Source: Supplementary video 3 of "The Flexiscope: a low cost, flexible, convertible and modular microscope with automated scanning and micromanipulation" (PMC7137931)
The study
The authors build a reconfigurable microscope from commercially available optical and mechanical parts and test its imaging, automated scanning and micromanipulation, using tissue of the ctenophore Pleurobrachia pileus (a gelatinous marine invertebrate) among other samples.

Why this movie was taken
It is part of the test of oblique infrared illumination (OIR), done in the upright/electrophysiology configuration. 850 nm LEDs light the sample at an angle from above or below, and an infrared-sensitive monochrome camera records it. There is no stain or fluorescent marker: grey levels are contrast from the oblique light, so bright and dark edges are not labels. The paper's OIR stills show P. pileus tentacles, ciliary structures and body wall; the caption does not say which part is filmed here or whether the tissue is alive. The first and last frames show a single grey panel with black side borders. Objective, frame interval and playback speed are not given. A white scale bar is drawn without a value (50 µm in the tentacle stills, 500 µm in the ciliary and body wall still; unsure which applies).

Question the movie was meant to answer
What can be made out in unstained tissue with this illumination, and what, if anything, changes over time?

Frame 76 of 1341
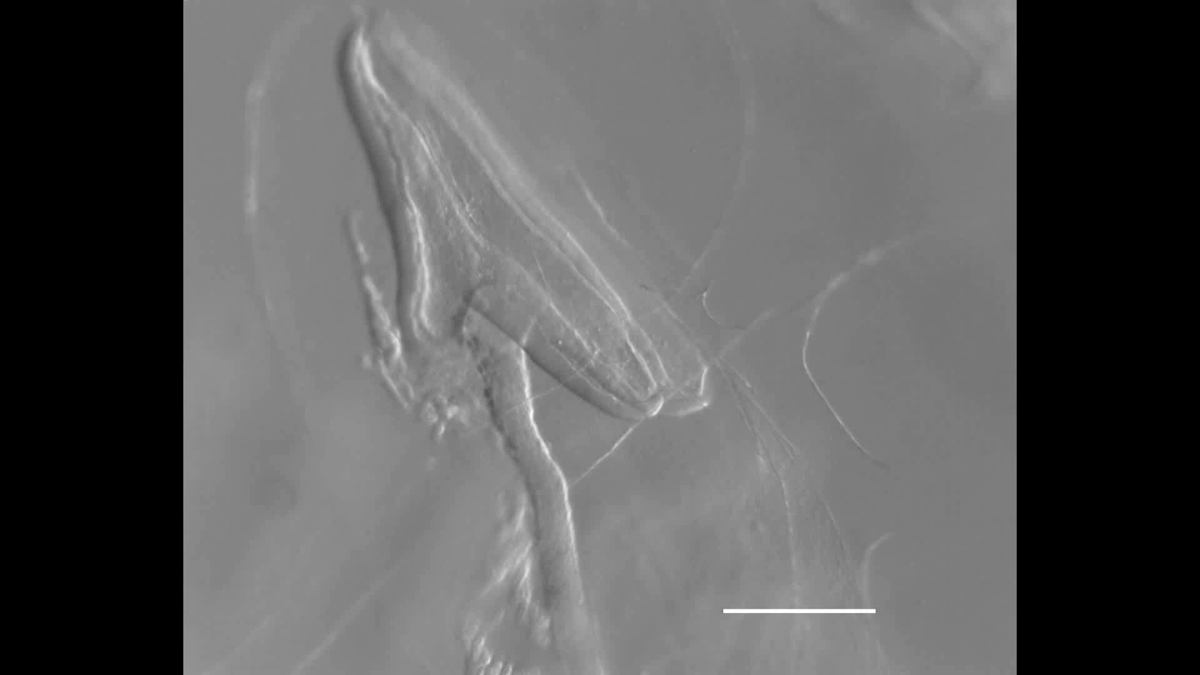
This is unstained tissue of the ctenophore *Pleurobrachia*, whose epithelia enclose soft mesoglea crossed by long smooth-muscle fibres and nerve cells. In living ctenophores, comb plates of thousands of bundled cilia drive swimming, paced from the aboral gravity sensor through ciliated grooves. Cilia also move fluid through the gut canals, while muscle bends the body and retracts the tentacles, whose colloblasts stick to prey. No stimulus is described; the test is whether oblique infrared light can resolve such parts and any movement they still make.

Here a translucent, tapering body is bounded by a smooth, thick margin, with fine strands running lengthwise inside it, probably muscle fibres or folds of a thin wall. A stalk-like strand meets its side, smooth on one edge and rough on the other, and farther along, slanted tufts beside it look like bundled cilia. Thin threads, one stretched taut between body and stalk and others loosely curved, could be muscle fibres or mucus. The granular, ragged clump near the junction suggests torn or shed cells. I favour a ciliated piece of body wall or canal, but a tentacle fragment remains possible. The tissue keeps its form, yet one still frame cannot show whether the cilia beat, the muscle contracts or the tissue is alive.

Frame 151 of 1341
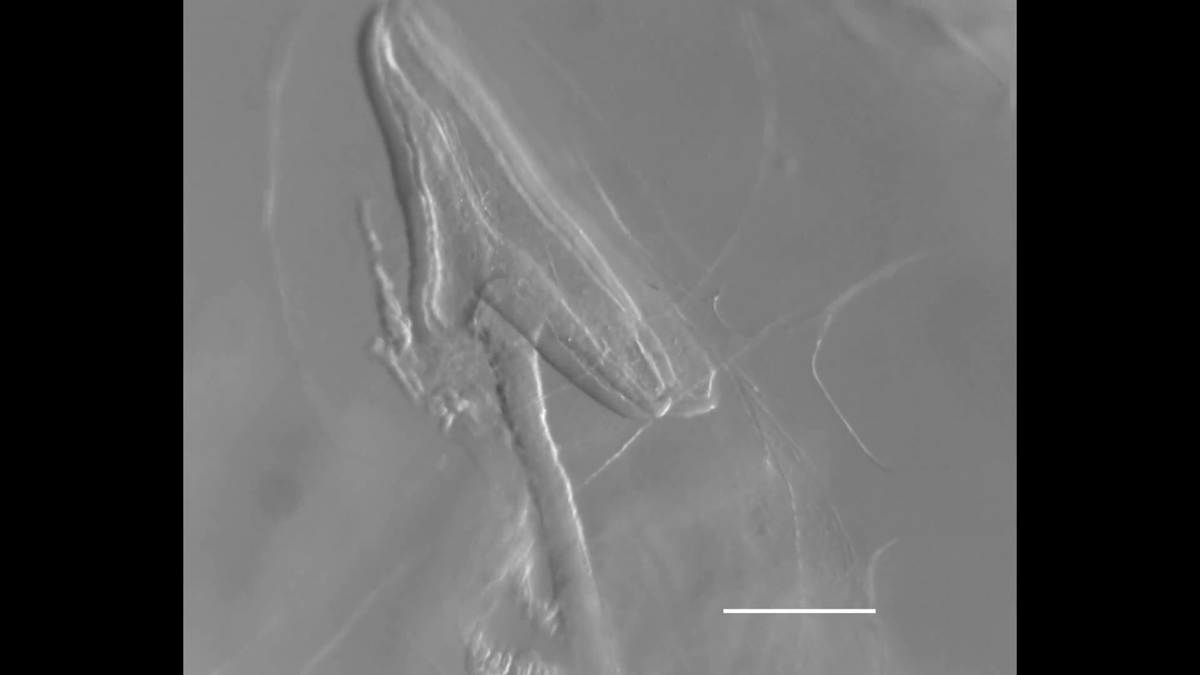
The stalk loses its sideways bend and straightens in one quick step, within three frames, a little past midway through the interval, while the tapering body keeps its outline. The junction, clump and ragged strip move down the stalk by roughly a fifteenth of the scale bar in the same step, but the blunt end, the curved thread and out-of-focus material hardly move. A tug along the stalk from beyond the view would do this, because it pulls out the bend and draws the junction after it. Smooth muscle in the unseen stalk could pull so fast, and so could handling. The taut thread, probably a muscle fibre or mucus strand, stays straight and nearly reaches the stalk throughout, so nothing shows that it slipped or broke.

Soon afterwards the body and threads begin to slide toward the curved free thread, the narrow end moving farthest. Out-of-focus material moves too, which suggests tissue and surrounding fluid carried together, rather than local muscle contraction. The tufts beside the stalk change outline with it, but these frames cannot establish ciliary beating.

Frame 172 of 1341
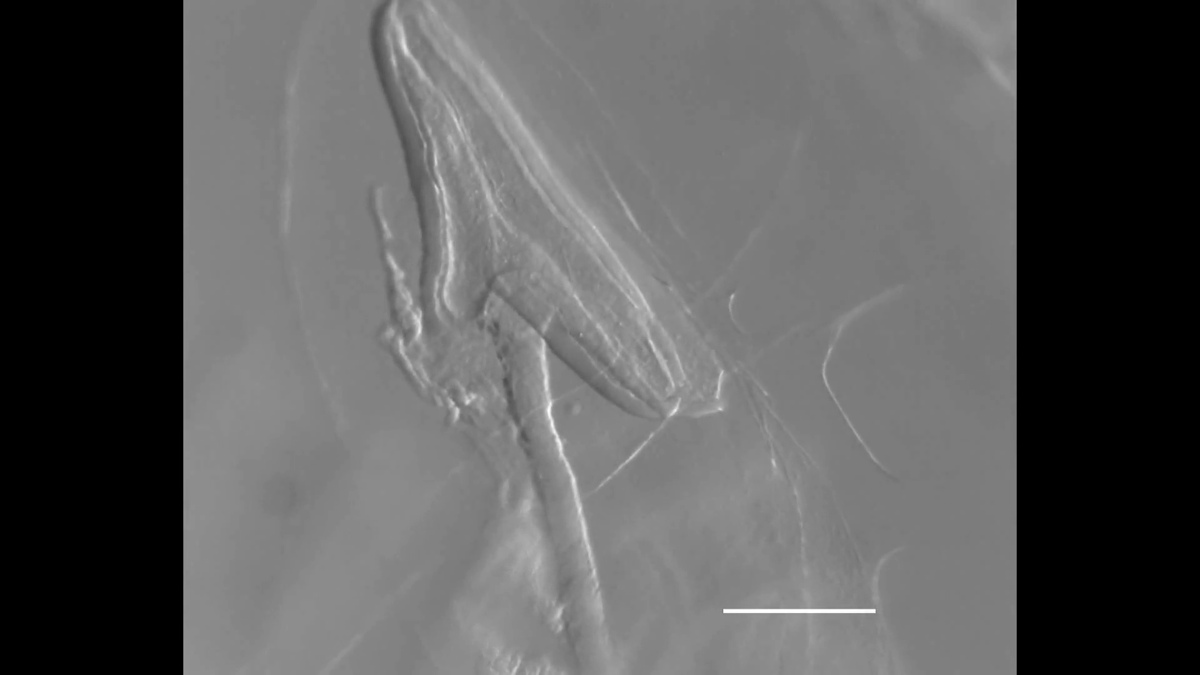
The tissue drifts and tilts as a connected piece, with no sign that its muscle has shortened. Body, stalk and threads shift sideways toward the curved free thread, the body by only about a tenth of the scale bar's length, and out-of-focus material goes the same way. They do not move quite equally. The body's narrow end, the side tuft and, less so, the ragged clump also rise, while the far arm of the curved thread swings the opposite way along the body's axis. Such divergence suits soft tissue sheared or stretched in slowly moving fluid. The clump's lower edge looks drawn out toward the ciliated-looking tufts, so soft cells or mucus there may be stretching, though a changed depth of focus could also bring these strands into view.

The stalk stays nearly straight, so its earlier straightening was not a brief sway. The thread beside it also stays straight, with more of its length visible, and still ends near the stalk, as a tether would. The tufts change outline without a resolvable rhythm, leaving ciliary beating unproven.

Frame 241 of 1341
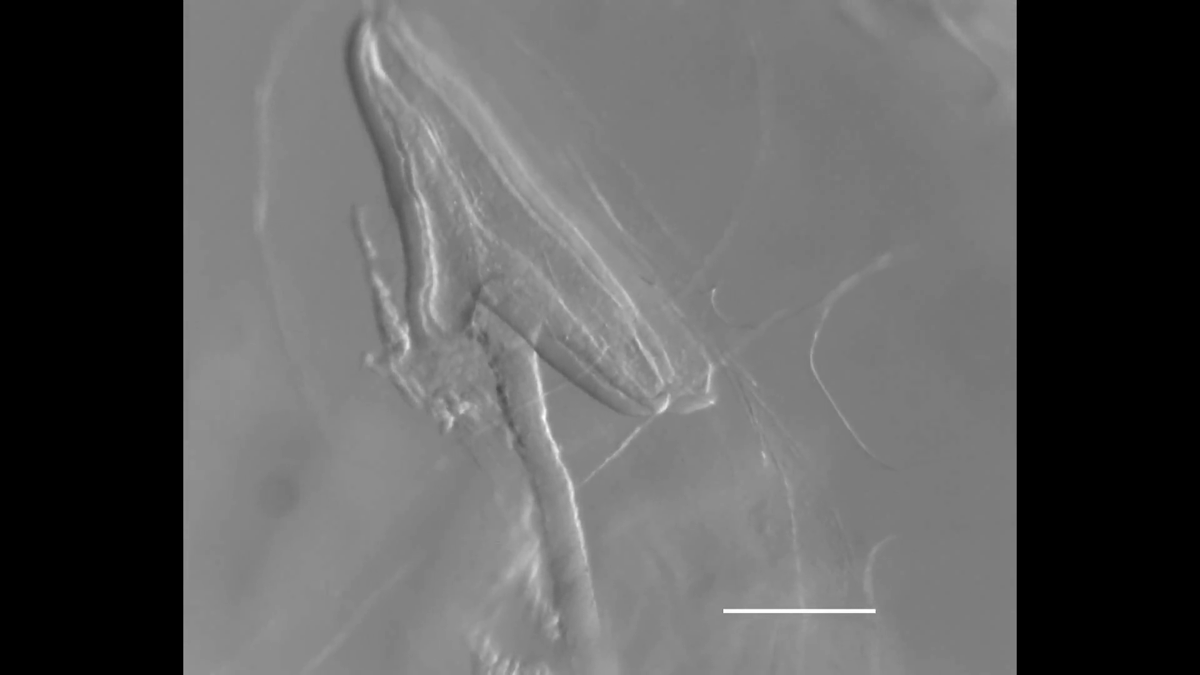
The tissue finishes its slow slide, pauses, then drifts back away from the curved free thread as a nearly rigid piece, with out-of-focus material moving along with it, so fluid or a shift of the whole preparation is likelier than its own muscle. The body's narrow end swings farther than its blunt end, a tilt of only a few degrees, while its length and lengthwise strands show no clear shortening.

Near the middle of the interval the stalk, which had begun to bend again at the straight thread, straightens within three frames, and the junction dips down the stalk while the blunt end stays. This is a smaller version of the earlier quick step and again fits a tug along the stalk. The straight thread stays beside it, supporting a tether.

The body also probably rolls or tilts in depth: its far margin softens as fine strands inside the wall come into focus. The drawn-out strands below the clump fade too, so my earlier suggestion that they were stretching is weaker; focus may explain them. The curved thread's near arm swings while its far end barely moves, so that end may be held elsewhere. The slanted tufts by the stalk now form a clearer, evenly spaced row, strengthening the case for bundled cilia, but no beat is resolved.

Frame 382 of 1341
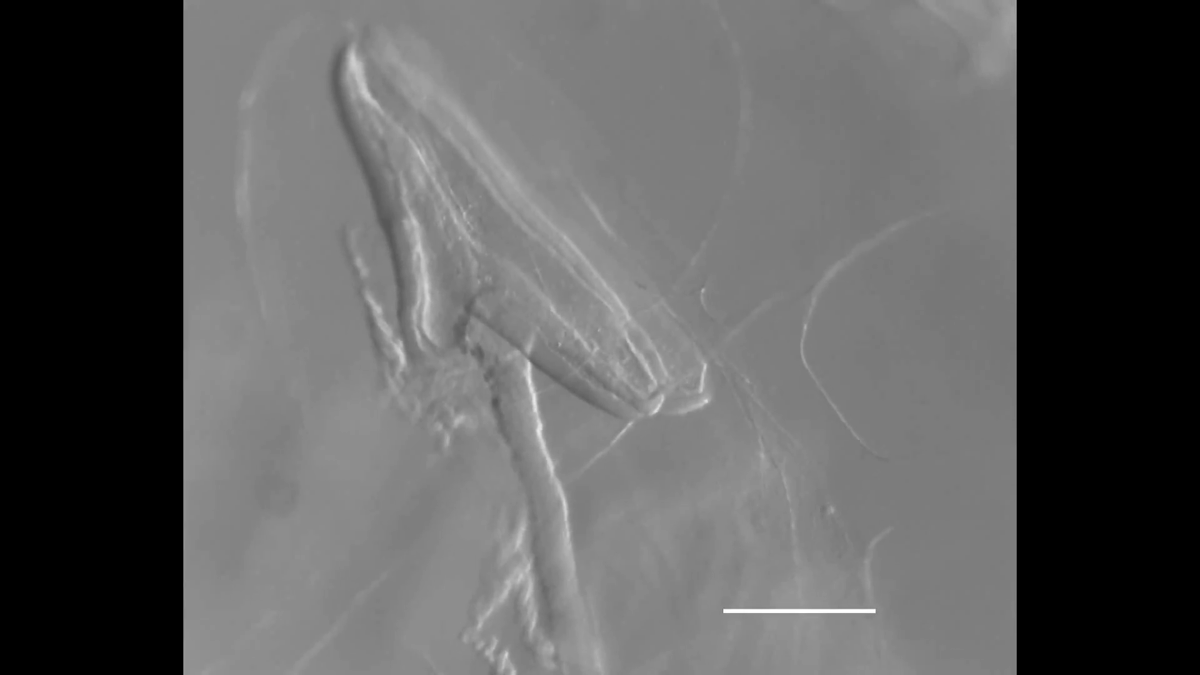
The tissue keeps sinking and turning slowly as a loose, passive piece, moving farthest at its narrow end while the blunt end hardly shifts. The body is foreshortened by only a few percent. Muscle shortening would be one cause, but the lengthwise strands show no local thickening or buckling, and the narrow end and ragged clump blur together, so a tilt in depth is likelier. Meanwhile the stalk slowly bends again where the straight thread meets it, and most of its first shape returns. Fast straightening and slow re-bending fit an elastic strand in viscous gel, probably mesoglea, held by a tether. A slight, quick straightening interrupts this near the end, with almost no movement of the body.

As the clump leaves focus, the structure beside the stalk resolves into ragged, branching strands, much like the tuft along the body. I therefore soften my earlier case for a regular row of bundled cilia: these may be torn epithelium or mucus, with only the lowest part still looking evenly comb-like. Late on, a small particle runs along the threads beyond the blunt end, by about 0.6 of the scale bar in 18 frames, then turns back while the tissue is nearly still. Recirculating fluid would carry it so, perhaps driven by cilia, or it may swim by itself.

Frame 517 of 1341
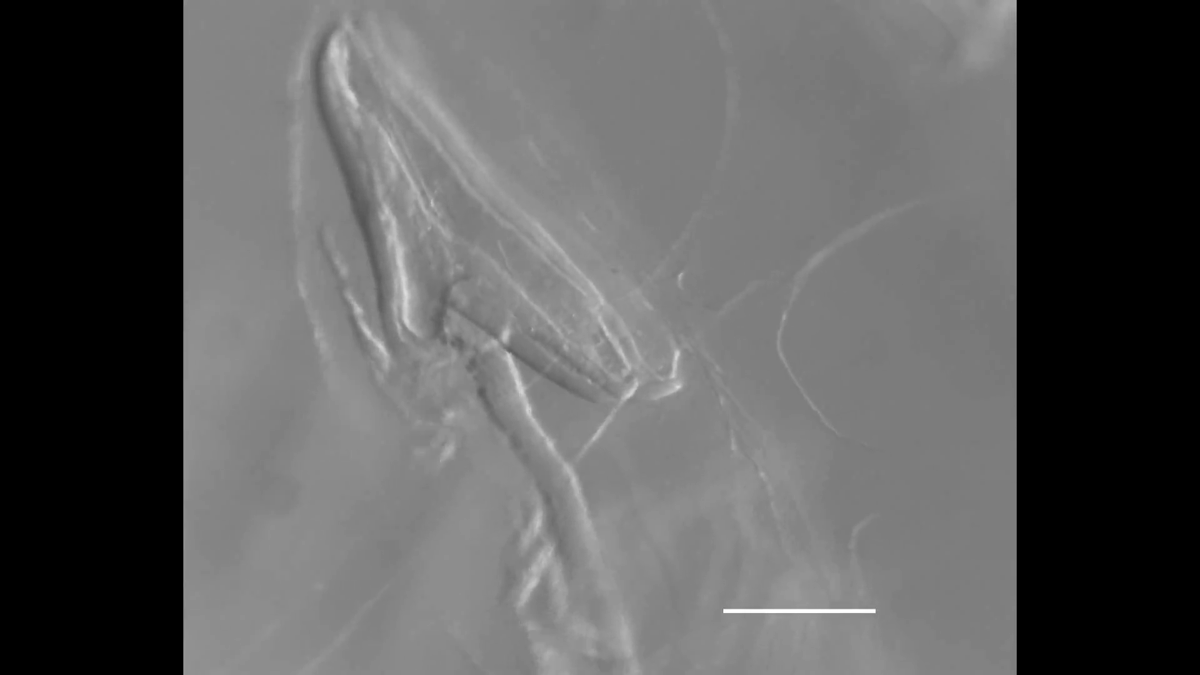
The tissue rests almost motionless for most of this interval, then changes shape in one quick step near the end: the body shifts by roughly a sixth of the scale bar's length while the lower stalk swings the opposite way. The stalk's bend, already re-formed during the rest, sharpens where the taut thread meets it, and the thread keeps about the same length. The thread is therefore probably an intact tether, and the stalk a flexible strand that bends around it.

Opposite movement of body and stalk rules out simple drift as one rigid piece. The curved thread moves with the body, but a fainter, out-of-focus filament on the body's other side moves toward it, so shearing fluid or a pull outside the view is likely. Out-of-focus material farther away hardly moves, which favours a local pull over bulk flow. A muscle twitch could also start this abruptly, yet neither body nor stalk clearly thickens or shortens. The ragged tufts keep their outline while the tissue rests, then fold with the stalk, which weakens the case for actively beating cilia there.

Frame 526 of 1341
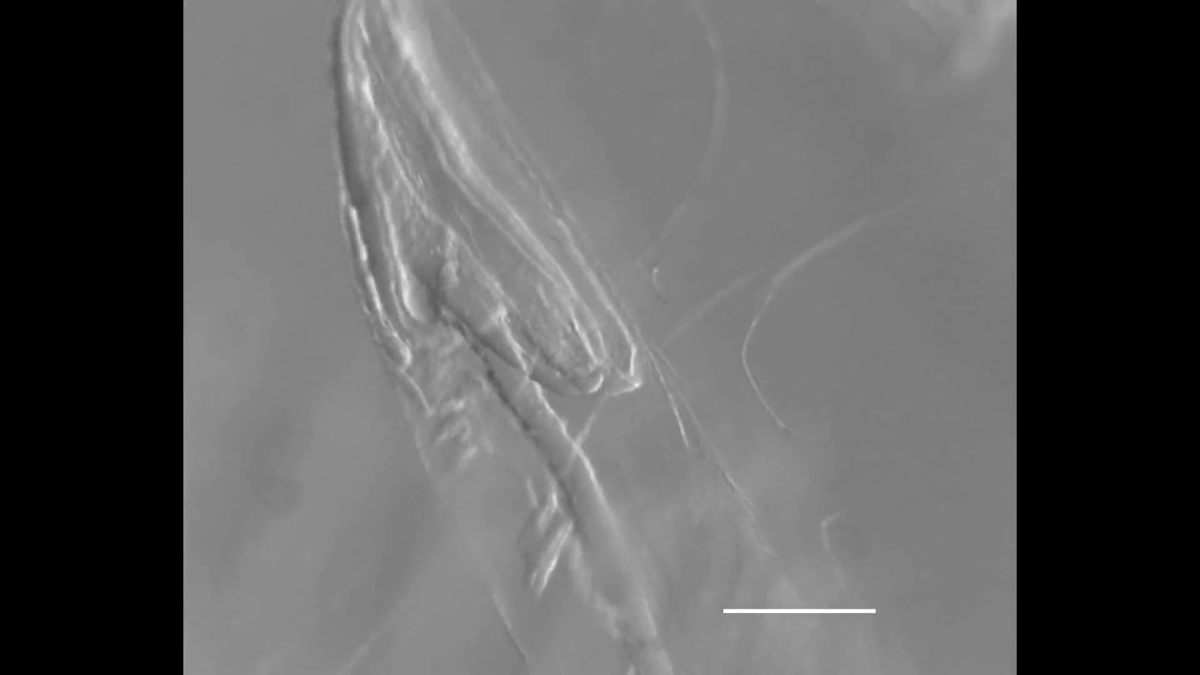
The tissue is being drawn out along its long axis and narrowed sideways, continuing the step that had just begun. The body's narrow end slides out of view while its blunt end barely advances, and its margins close in. The ragged strip and outer filament on one side press toward the body as the blunt end and free curved thread move in from the other.

That convergence fits strands embedded in one soft gel, probably mesoglea or mucus, under a lengthwise pull, and makes my earlier idea of shearing fluid less likely. The pull could come from muscle outside the view or from handling. Local transverse muscle could narrow the body, but would less simply draw in the loose threads. Some roll or tilt also contributes, since the far margin and clump regain focus.

The stalk swings toward the body's line and partly straightens, the gap between them closing. As it does so, the tether can be followed across the stalk's face to its other side, so its shorter span beyond the edge is partly overlap, and it may run over the stalk rather than end at it. The slanted strands show no resolved beat.

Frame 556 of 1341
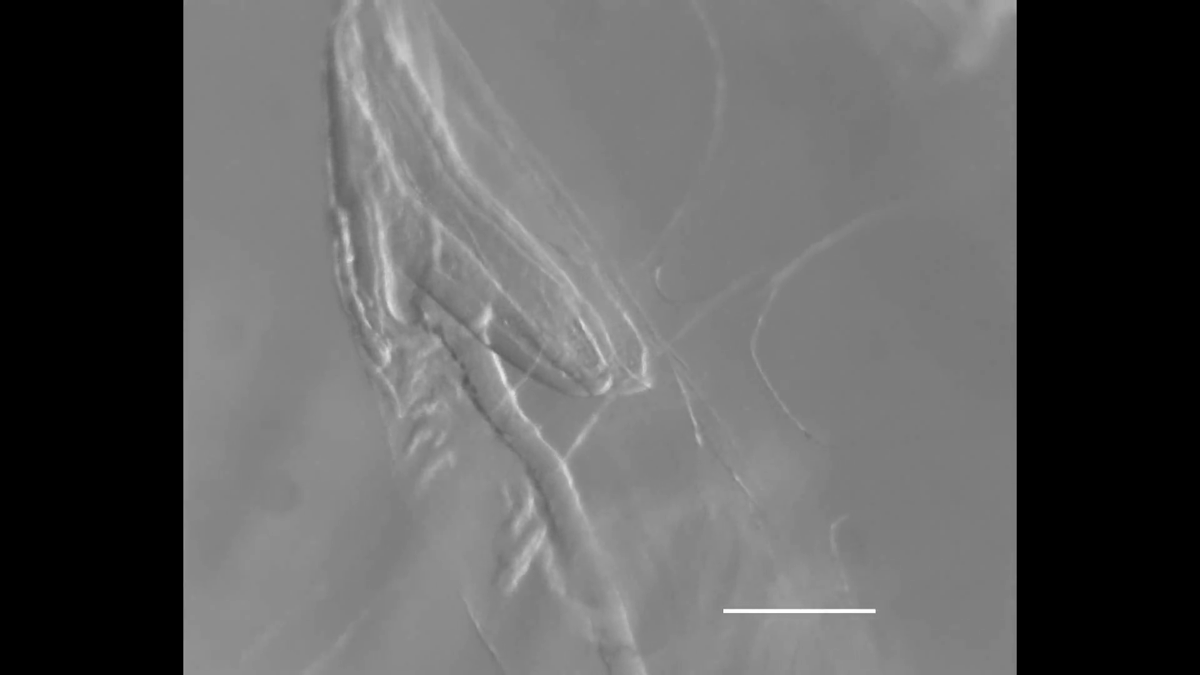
The tissue narrows a little further, then reverses and spreads sideways beyond its shape at the start of the interval. The stalk first presses against the body and the blunt end and curved free thread edge in; from about midway, body and threads swing back one way while the stalk and ragged strip move the other, reopening the gap. Such a coordinated return is what soft gel, probably mesoglea or mucus, would do as a lengthwise pull eases, so the earlier narrowing was not lasting damage. Relaxation of muscle, here or outside the view, could release the pull, as could handling or fluid; no local muscle thickening separates these.

As the gap opens, the stalk bends again at the tether, whose visible span lengthens. A second fine thread between upper stalk and body, faintly visible since the start of the movie, comes back into view, so several strands probably link them. The slanted strands on the ragged strip separate into a clearer row, but this follows the spreading and shows no ciliary beat.

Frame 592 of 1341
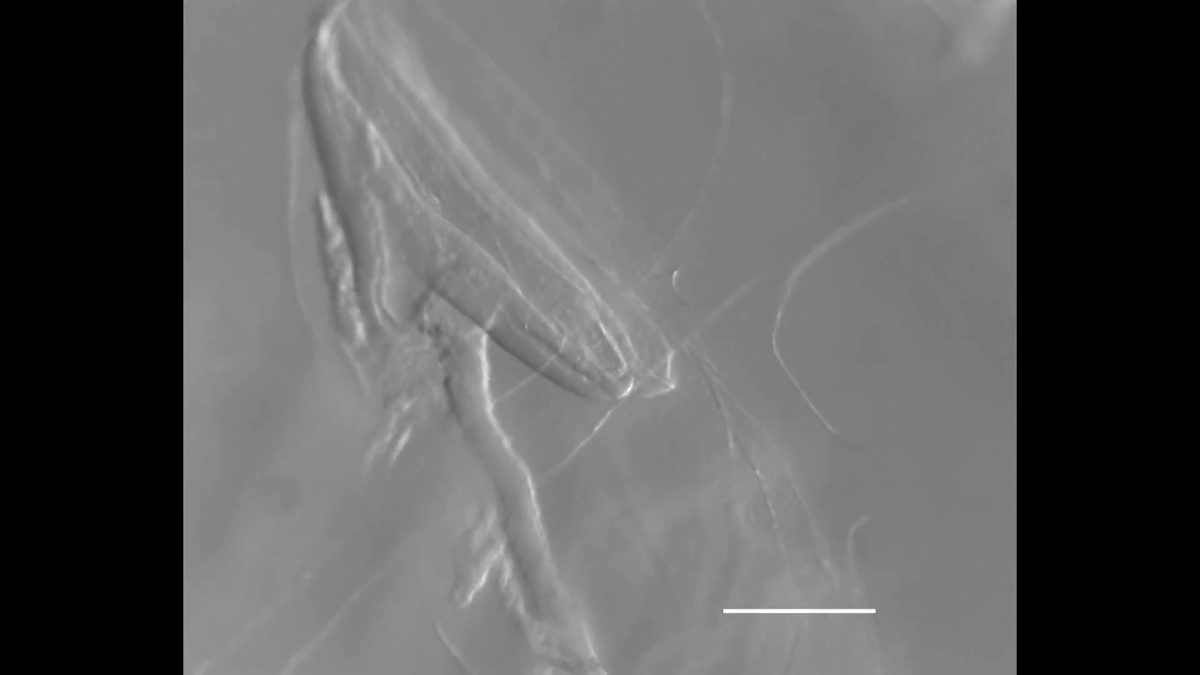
The tissue goes on recoiling: the body's narrow end slides back into view as the body broadens, and the stalk swings away from it. The motion is smooth and slows strongly, the middle of the stalk falling to about a fifth of its starting speed, as expected of viscoelastic gel, probably mesoglea, creeping back after a lengthwise pull. Lengthwise muscle could also shorten and widen the body, but no strand clearly thickens or buckles. Part of the widening is probably tilt, since the far margin and upper tuft lose focus.

The stalk pivots at its junction and takes a shallow S shape. It still juts toward the body where the first thread meets it, so that tether probably carries tension. The second thread meets the opposite curve, giving no sign that it pulls there. Both visible spans lengthen, by stretching or by emerging from behind the body, so elasticity remains unproven. A pale outer filament separates from the ragged strip, as earlier compression would predict on release. The slanted strands show no resolved ciliary beat.

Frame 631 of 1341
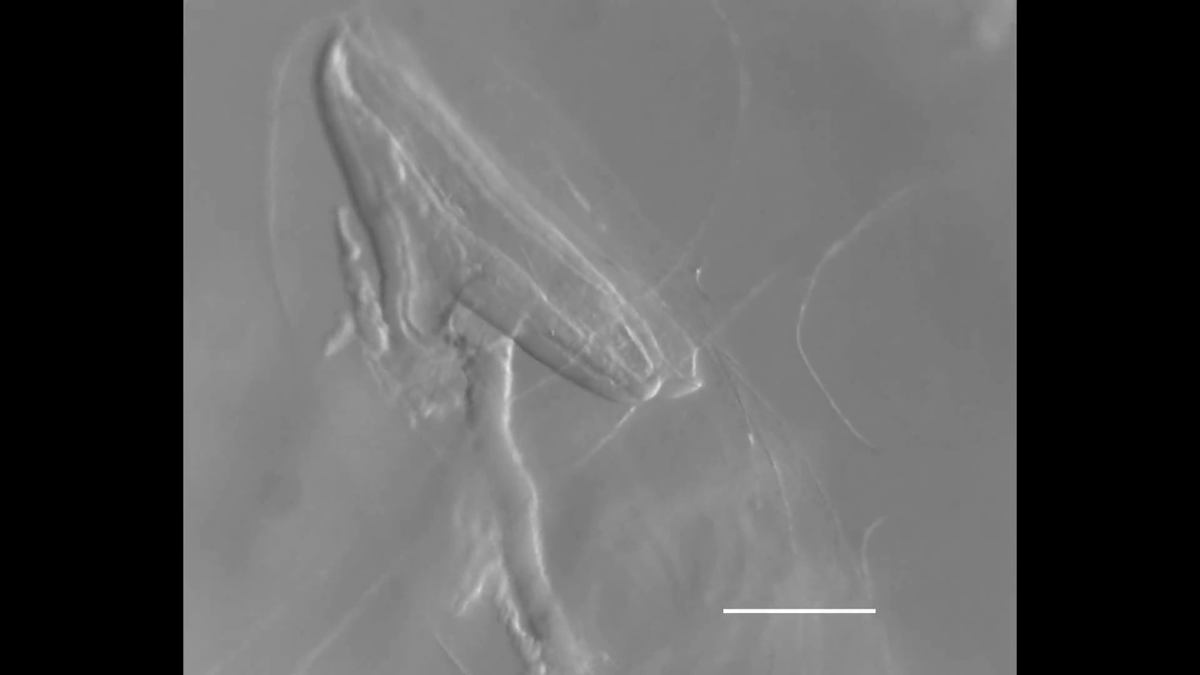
The tissue's recoil tails off and passes into a sideways drift. Early on, the pale outer filament and the lower stalk keep swinging away from the body, more and more slowly, as expected of viscoelastic gel settling after a pull. Later, the body, ragged strip, stalk junction and curved thread shift together by about a seventh of the scale bar. Out-of-focus material at other depths goes the same way by a similar amount, while the outer filament hardly follows, so slowly moving fluid or a slide of much of the preparation is likelier than a pull on this tissue alone.

The narrow end also slides toward the blunt end, foreshortening the body slightly. Elastic recoil, tilt or muscle shortening could each do this, but no strand visibly thickens or buckles.

The stalk turns at its junction and keeps jutting toward the body where the first thread points. This supports a tether under tension, although the thread's far end fades and attachment is no longer visible. The slanted strands fold up and lose their regular row, with no resolved beat, further weakening the case for bundled cilia.

